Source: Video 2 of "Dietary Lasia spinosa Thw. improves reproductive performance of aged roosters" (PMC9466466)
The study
The authors fed 500-day-old Guangxi Partridge breeder roosters a basal diet with 0%, 2% or 4% powdered rhizome of the plant Lasia spinosa (groups LST0, LST2, LST4) for 44 days, the first 7 being adaptation. They collected semen by abdominal massage and measured sperm by computer-aided analysis on days 1 and 37 of the experimental period.

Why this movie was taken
It is a representative sperm analysis recording from the end of the experiment, one of three. The text implies one video per group in order, which would make this the 2% group (LST2), but the printed captions label all three LST0, so the group is uncertain. It is a single greyscale view from an HTM-IVOS II analyser; bright curved shapes on a dark background are sperm. No fluorescent marker is mentioned, and no coloured tracks, clock or scale bar appear in the frames seen. Frame interval and scale are not given.

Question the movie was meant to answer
How do the sperm in this sample move, and how many are moving, at the end of the feeding period?

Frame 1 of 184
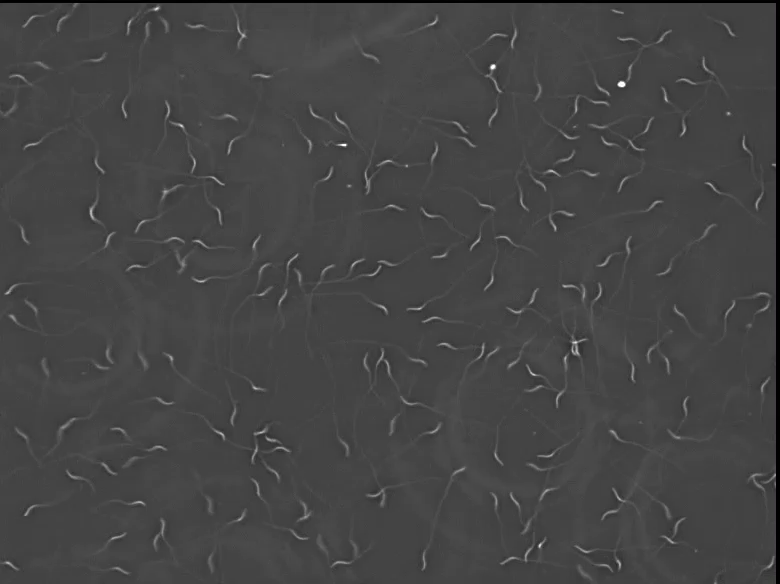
These are ejaculated sperm from an aged rooster, spread in a thin fluid layer. Unlike the paddle-headed sperm of many mammals, each carries a slender, curved head: a condensed, cylindrical nucleus tipped by a small acrosome. Behind it, a short mitochondria-bearing midpiece leads into a long flagellum. Here the bright, bent rods are mainly heads, perhaps with the midpiece, while flagella show as faint trailing threads, often too thin to follow. From other work, dynein motors burn ATP from mitochondria and glycolysis to slide the axonemal microtubules, and the resulting bending waves push the cell forward. In the hen, that drive helps sperm pass the vagina and reach the storage tubules.

Ageing can weaken this machinery, probably in part through oxidative damage to the sperm's polyunsaturated membranes and mitochondria. The recording tests how many cells swim and how well after the feeding period, although one sample of uncertain group cannot show a diet effect.

At this moment the sperm are numerous and mostly dispersed, pointing in all directions with no shared alignment. A few heads meet or cross in small, star-like groups, which may be attachment or chance overlap. Most heads look slender and gently curved, but intact shape does not prove motility; only displacement in later frames can.

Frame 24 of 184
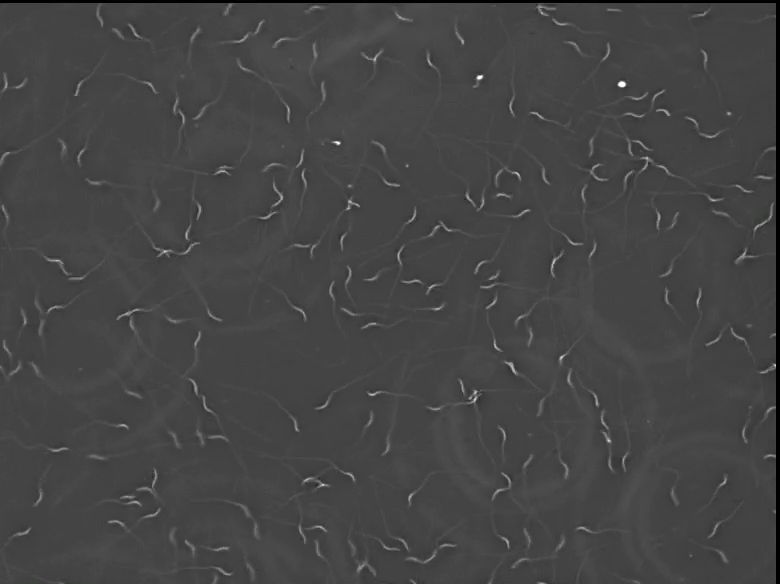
Most of these sperm are alive and swimming: within 23 frames nearly the whole arrangement of heads has been replaced, with faint flagella trailing behind many of them. The change is smooth from frame to frame. A typical free head advances by about a fifth of its own length per frame, head first, on headings spread all round the compass. Bulk flow cannot explain this, because several small particles among the cells hold their places while sperm move past in all directions. One brighter particle creeps slowly, perhaps jostled by passing cells. Dynein-driven bending is therefore probably producing real forward thrust, which implies that these cells still have usable ATP and working axonemes despite the rooster's age.

The star-like group seen earlier disperses within a few frames, and similar crossings form and dissolve elsewhere, so most of these look like brief encounters rather than stable agglutination. A minority behaves differently: about one head in twenty stays within a third of a head length of one spot for the whole interval. One such sperm toward the right edge keeps the same curve and the same straight trailing thread throughout, so it is probably stuck and not beating. Without a frame interval or scale, true speed cannot be given.

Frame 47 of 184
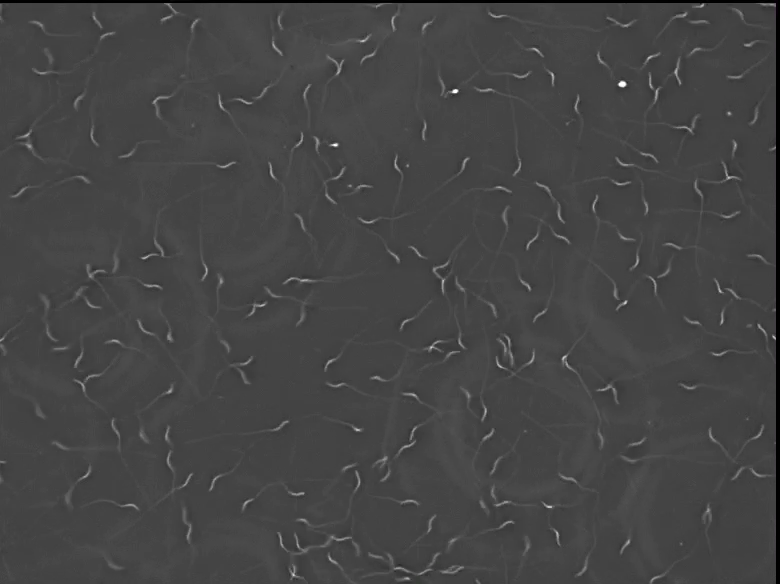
Motility is sustained: the free sperm keep the same pace as before, about a fifth of a head length per frame, and over the interval they again exchange almost all their positions. With no sign of stalling, these cells are probably still regenerating ATP fast enough to feed axonemal dynein, although the missing time scale means this shows only short-term endurance. Headings stay mixed, so there is no evidence of a shared cue or bulk current. The slowly creeping bright particle moves on by more than a head length while its brighter neighbour stays fixed, which fits local jostling.

One sperm right of centre keeps the same anchor point throughout. Swimmers repeatedly cross it, so its bright front seems to swing, but whenever it lies clear of them its head stays at nearly one angle, turning only slowly by some 10 to 20 degrees, and its thread stays straight. Another toward the right edge holds its head angle within a few degrees. Both are probably stuck to the glass with a stalled or only feebly beating flagellum; a slow tilt like this is easily explained by nudging. Tight crossings nearby form and loosen within a few frames, further supporting brief encounters over agglutination.

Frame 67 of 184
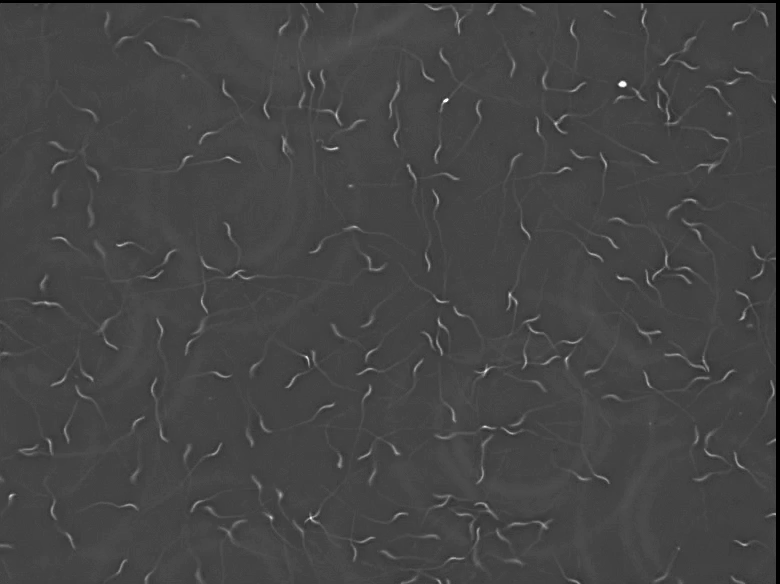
The sperm keep swimming, but this stretch shows that the recording does not run at an even pace. For the first few frames the heads advance as gradually as before, then two successive steps around frames 52 to 54 carry them about three times as far, as if frames were missing. From frame 56 to frame 65 every head, visible flagellum and particle holds one identical pose, before nearly all the sperm appear in new places. Independently beating cells would not stop together mid-stroke and restart together, so this is almost certainly one frame repeated and then a time gap, not a loss of ATP or dynein activity. After the gap the step size is ordinary again. Frame number is therefore not a reliable clock for speed in this stretch.

The brightest particle stays put across the jump, so this is the same field, and mixed headings still argue against bulk flow. The mobile particle has shifted slightly and now lies against a sperm, which fits jostling. The sperm crowded below centre have separated, again favouring transient encounters over agglutination.

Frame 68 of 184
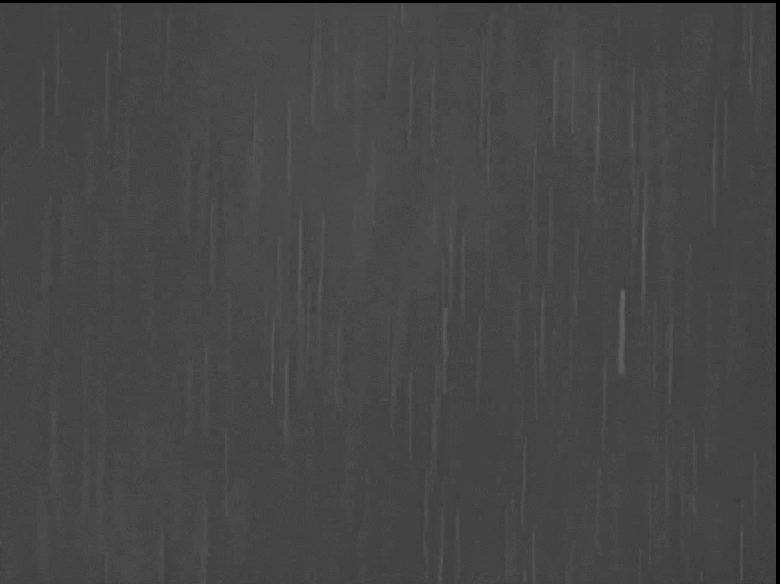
The sperm have not suddenly aligned and raced in one direction; the whole slide is being moved beneath the objective. Every cell is drawn into a parallel streak, and both bright particles, including the one that had stayed fixed throughout, are displaced along the same line by about the same distance. Flagellar thrust could not do this: sperm swim on independent headings, and particles have no motor. A fluid current is also unlikely, since it would not be expected to carry loose and apparently stuck objects equally.

This moment therefore says nothing about dynein activity, ATP supply or motility, because the shared movement swamps each cell's own swimming and hides its head and tail. The operator or analyser is probably moving to another field, as is usual in computer-aided sperm analysis, to sample more of the ejaculate. If so, the sperm that follow will be largely different individuals, and the tethered cell noted earlier cannot be assumed to be followed further.

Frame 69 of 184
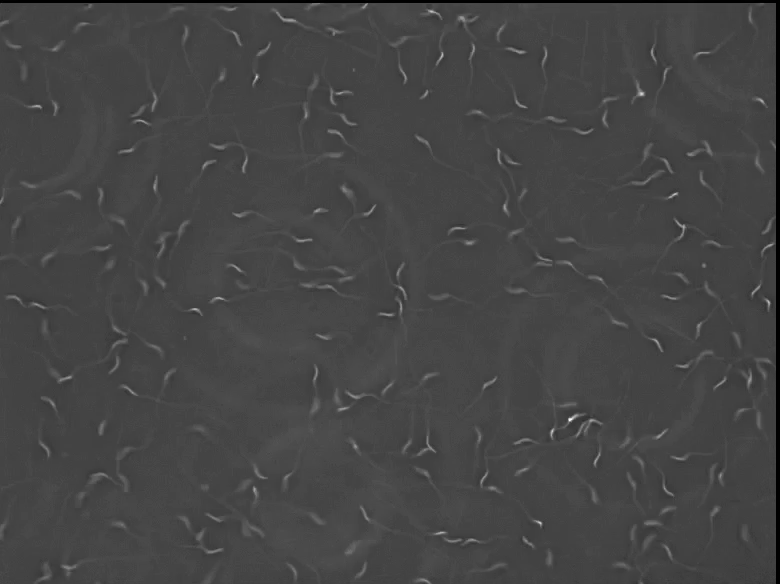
These are almost certainly different sperm from the same ejaculate, now seen after the slide has come to rest. Heads are distinct again and point in all directions, and neither bright particle from the first field can be recognised. The immediate return of mixed headings supports slide movement as the cause of the streaks: the cells had not turned together, and no shared alignment suggests that fluid flow reoriented them.

The new field resembles the first, with a similar number of slender, curved heads spread through the fluid. Heads all over the field are softer than just before the move, unevenly so, probably because the image is still settling after the move; this one frame therefore says little about the depth at which each cell swims. Several flagella hold gentle bends, as a beating axoneme would, but a stalled tail can also stay curved, so one pose cannot show motility. A few heads crowd together, notably right of and below centre, and only later frames can separate attachment from passing contact.

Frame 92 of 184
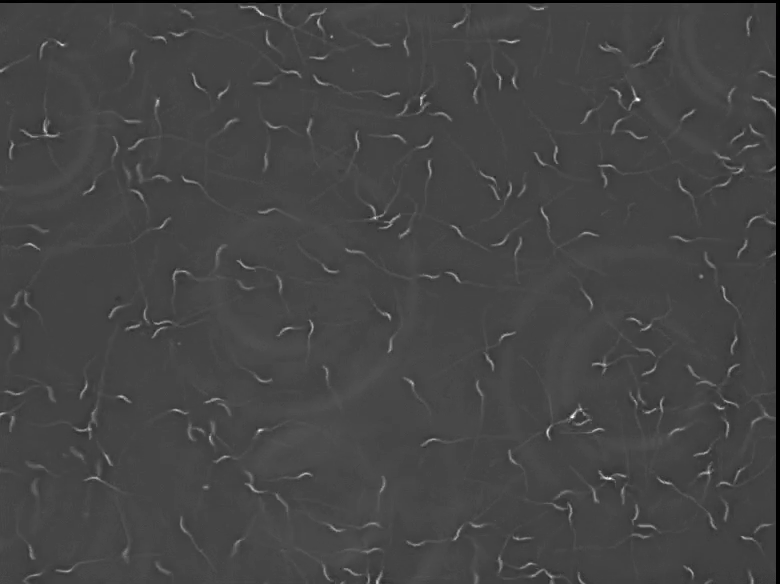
Most sperm in this second field are also swimming actively: free heads advance smoothly by about a fifth of a head length per frame, on mixed headings, while several small particles stay put or shift only slightly. The particles argue against bulk flow, so dynein-driven flagellar beating is again the likely source of movement. Vigorous motility is therefore not peculiar to the first group of cells, although its true speed still cannot be read.

The crowd right of and below centre proves partly persistent. Free swimmers come and go, but a bright body, a neighbouring hooked head with threads trailing from it, and a third head just beyond them stay there throughout. A short strand runs from the bright body toward the hooked neighbour, so these sperm are probably stuck to one another, to the glass or to shared material. The bright body itself hardly shifts, and its outline changes mostly when a swimmer crosses it.

These are not the only idle cells. Nearly one head in ten keeps its place through the interval, including a short head left of centre, and these are stuck, immotile or dead. Most crossings dissolve, so widespread agglutination remains unlikely.

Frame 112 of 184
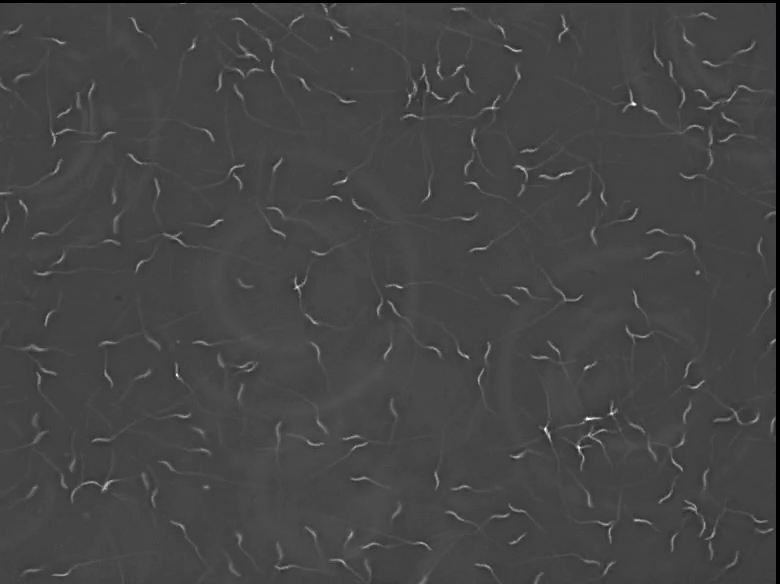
Free sperm keep swimming on mixed headings, while the anchored group right of and below centre becomes the scene of the densest crowding in the field. At first only a few heads lie beside its bright body. A loose group of swimmers then gathers on the side away from the hooked neighbour, reaches the body, and crowds it most tightly around frames 104 to 108, with several star-like crossings, before the numbers fall again. As the crowding peaks, the bright body is displaced by more than half a head length toward the crowd and then holds its new place. Swimmers caught on it or on its flagellum are probably pushing or tugging it.

This does not show that the site attracts or traps sperm. Swimmers that can be followed through it move as fast as those elsewhere, and other patches of the field become about as dense with no such body in them, so chance traffic past an obstacle is enough. The hooked neighbour keeps almost the same pose until the crowd reaches it, so it may be stalled or dead rather than beating. The short head left of centre also stays put. Crossings elsewhere disperse, with no sign of sample-wide agglutination or general loss of motor activity.

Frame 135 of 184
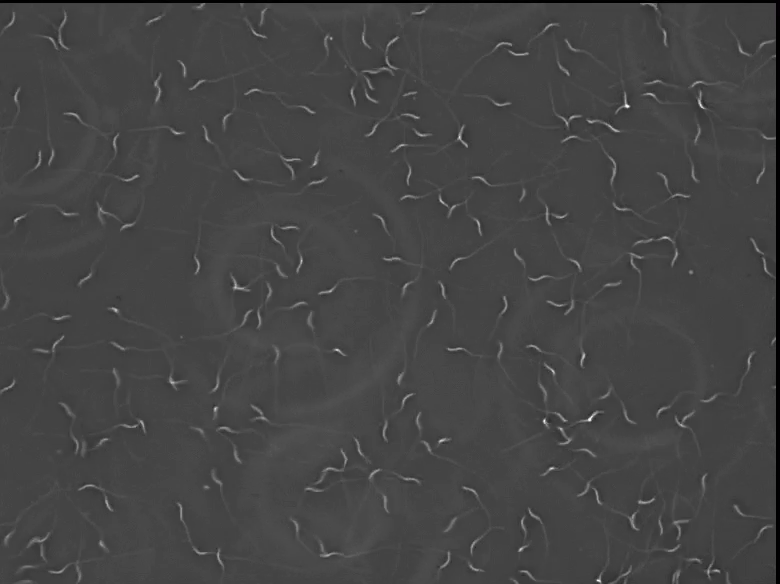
These sperm are making genuine forward progress, and many can be followed as individuals. One above centre swims head-first down the field, its long flagellum trailing behind. It covers roughly four head-lengths in fairly even steps and sways slightly from side to side, as expected when a beating tail makes the head recoil. Another crosses the middle toward the left, also head-first, on a shallower and slower path. Among heads followed nearly throughout, the typical net advance is between three and four head-lengths, the fastest cover about nine, and roughly one in ten stays within half a head-length. Because headings differ while small particles hold their places, dynein-driven propagated bending is the likely engine, not flow. The unequal advances probably reflect differences in beat or drag, although no absolute speed can be given.

The crowd around the anchored bright body eases early, then refills to nearly its earlier density, yet the body hardly moves. Crowding alone therefore does not displace it; its earlier shift probably needed a cell caught on it. The short head left of centre remains in place until late in the interval, when swimmers crowd that spot and make its fate uncertain.

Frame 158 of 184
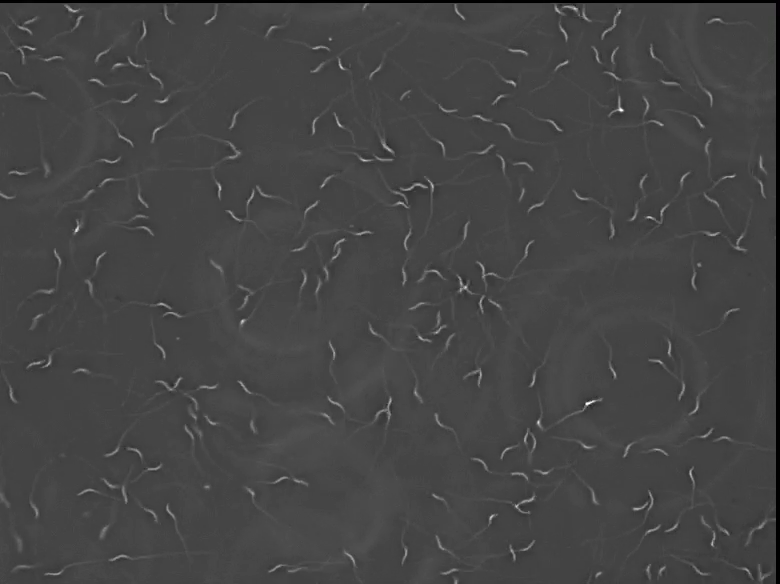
Most sperm keep swimming on mixed headings, while the stationary particles stay nearly fixed, so flagellar beating still drives most of the movement. The crowd right of and below centre nearly empties. Its bright body shifts by roughly half a head length, then holds while neighbours leave. With the swimmers gone, a thin, nearly straight thread is clear between it and its long-anchored neighbour, and in some frames it runs on past that neighbour in the same line. The body is therefore probably a stuck sperm rather than debris, its flagellum lying taut alongside or against the neighbour and no longer beating. The third anchored head trails a similar thread back toward the same place, so tails held together, or stuck at one spot, may tether these cells; whose tail is whose remains a guess.

Just right of centre, a new star-like gathering forms in the later half. Its middle wanders and its arms change as heads come and go, which fits crossing traffic better than one fixed adhesive site.

Two cells contrast with this turnover: a short head above centre keeps its place throughout, and a bright-ended sperm toward the upper right stays anchored with small pose changes. The first is probably immotile or stuck; the second may still be beating or merely jostled.

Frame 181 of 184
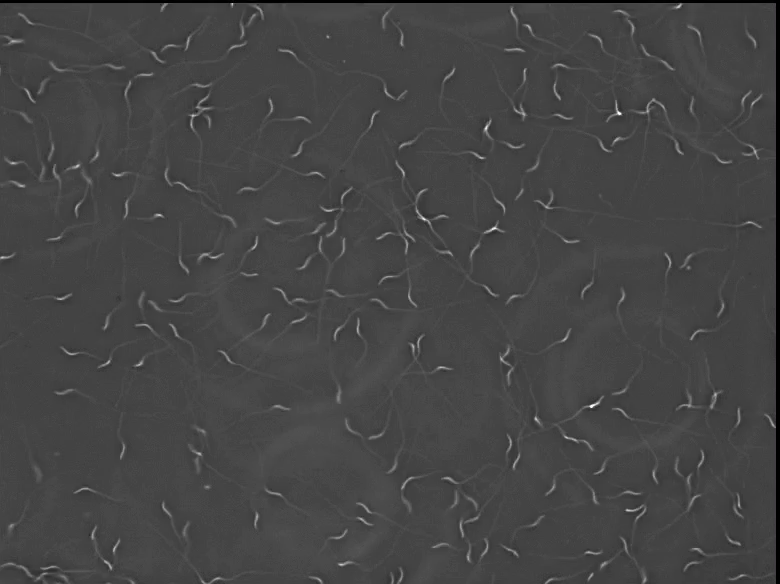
Most sperm are still swimming as the recording nears its end, and the cells show no general loss of motor activity. Free heads keep advancing on mixed headings, while three small particles stay put or creep only slightly, so dynein-driven beating remains the likely engine. A few steps, near frames 164 and 174 to 180, carry all free heads two to three times as far as usual; this is probably missing frames, not a burst of speed. The star-like gathering just right of centre has dispersed and fresh crossings appear elsewhere, supporting passing traffic over lasting agglutination.

The anchored group right of and below centre is the clearest exception. Its bright body, its neighbour, the third head and the threads running toward one spot barely move while swimmers gather on the neighbour's side and largely move on, so these cells are probably held and stalled. The anchored sperm at upper right also stays, with small pose changes that could be its own beating or jostling.

The sample thus looks mostly motile: about one head in twelve holds its place through the interval, and most of the rest travel. Without a reliable time scale or a comparison group of known diet, this gives no velocity or diet effect.

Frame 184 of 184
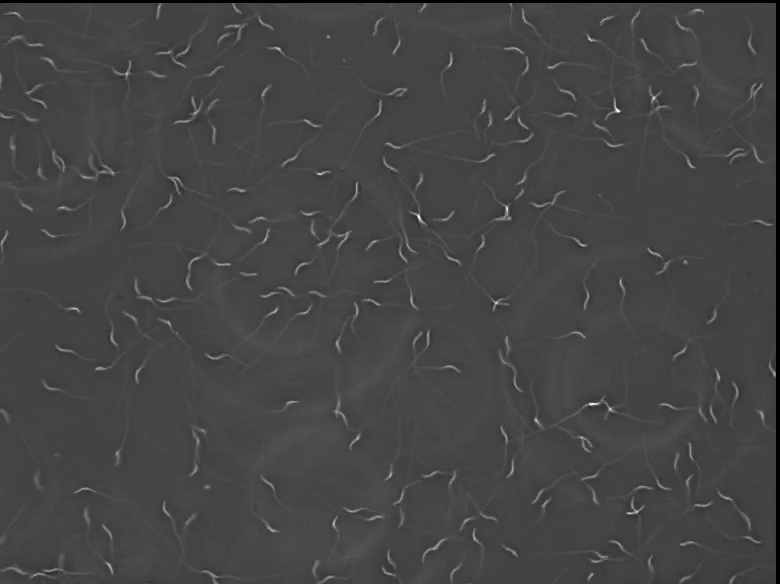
The sperm are swimming head-first along their own paths in the closing frames, which now lets individuals be followed. Just right of centre, two heads approach each other on converging paths and form a star-like crossing on contact. This directly supports my view that such groups arise from traffic, although the movie ends before these two separate. Above centre, two others travel past in opposite directions while particles nearby stay fixed, so flow cannot be driving them. Their heads advance by only part of a head length per frame and change curvature and tilt as they go, probably reacting to flagellar waves driven by dynein.

Some cells take no part: the trapped pair stays anchored, its bright body turning slightly as a swimmer reaches it, which could be nudging. A curved sperm at lower left and a short head left of centre keep position and pose, so they are probably immotile or stuck. The recording ends with a mostly motile population and a small non-progressive minority.

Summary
Rooster sperm are driven by a long flagellum, in which dynein motors spend ATP to slide microtubules and make bending waves; this is known from other work, including bird sperm (PMC4664960). Here the sperm lay dispersed with mixed headings at frame 1. By frame 24 nearly all had changed place past stationary particles, each free head advancing about a fifth of its length per frame, so swimming, not flow, moved them. About one head in twenty stayed anchored. Frames 56 to 65 repeat one image and a time gap follows; the streaks at frame 68 were slide movement.

From frame 69 a second field held almost certainly different sperm, which swam at much the same pace per frame. Swimmers crowded around a small anchored group, most densely near frame 106 and again near frames 126 to 137, and had mostly left by frame 158. Motor activity showed no general decline, although skipped and repeated frames hide how long the cells were watched.

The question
The movie answers this partly. Most sperm were moving in both fields, head-first and on independent headings, some with slight side-to-side sway. Heads followed through frames 112 to 135 typically advanced three to four head-lengths, the fastest about nine. Roughly 210 to 230 heads were visible at a time. About 5% kept their place for some 23 frames in the first field and about 7 to 9% in the second. This is not a clinical motility percentage: the time window is unknown, and slow cells are counted as moving. Velocity cannot be measured without a frame interval and scale.

By the same count, the paper's other two recordings held more stationary heads, about 45% in the first and 15 to 20% in the third. That fits good motility here, but timing may differ between files, groups are uncertain, and single recordings cannot show a diet effect.

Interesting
1. Sperm often met in star-like crossings that soon dissolved (frames 1 to 24, 158 to 181). Crowding probably causes chance contact, with little lasting head adhesion. I am fairly confident. Diluting the semen and tracking contact durations would test this; chance traffic predicts fewer contacts but unchanged durations.

2. Three anchored sperm, with threads running toward one spot, stayed together throughout the second field (frames 69 to 184). Tails stuck together or to the glass could hold them. Swimmers crowded them twice, but moved no slower there and formed crowds about as dense elsewhere, so I see no evidence of attraction. The bright body shifted only at the first crowding peak and again around frames 137 to 153. Confidence in tail tethering is low. Live/dead and DNA staining, on coated and uncoated glass, with flagella resolved, would test it.

3. Anchored sperm seen clear of passers mostly kept their pose, with threads that stayed straight (frames 1 to 55, 135 to 184). Failure to progress here therefore looks more like stalled or dead cells than vigorous beating against a tether. Confidence is moderate, because fine tail movement is barely resolved. High-speed flagellar imaging in dilute, non-stick chambers, with viability and mitochondrial potential dyes, would test it.

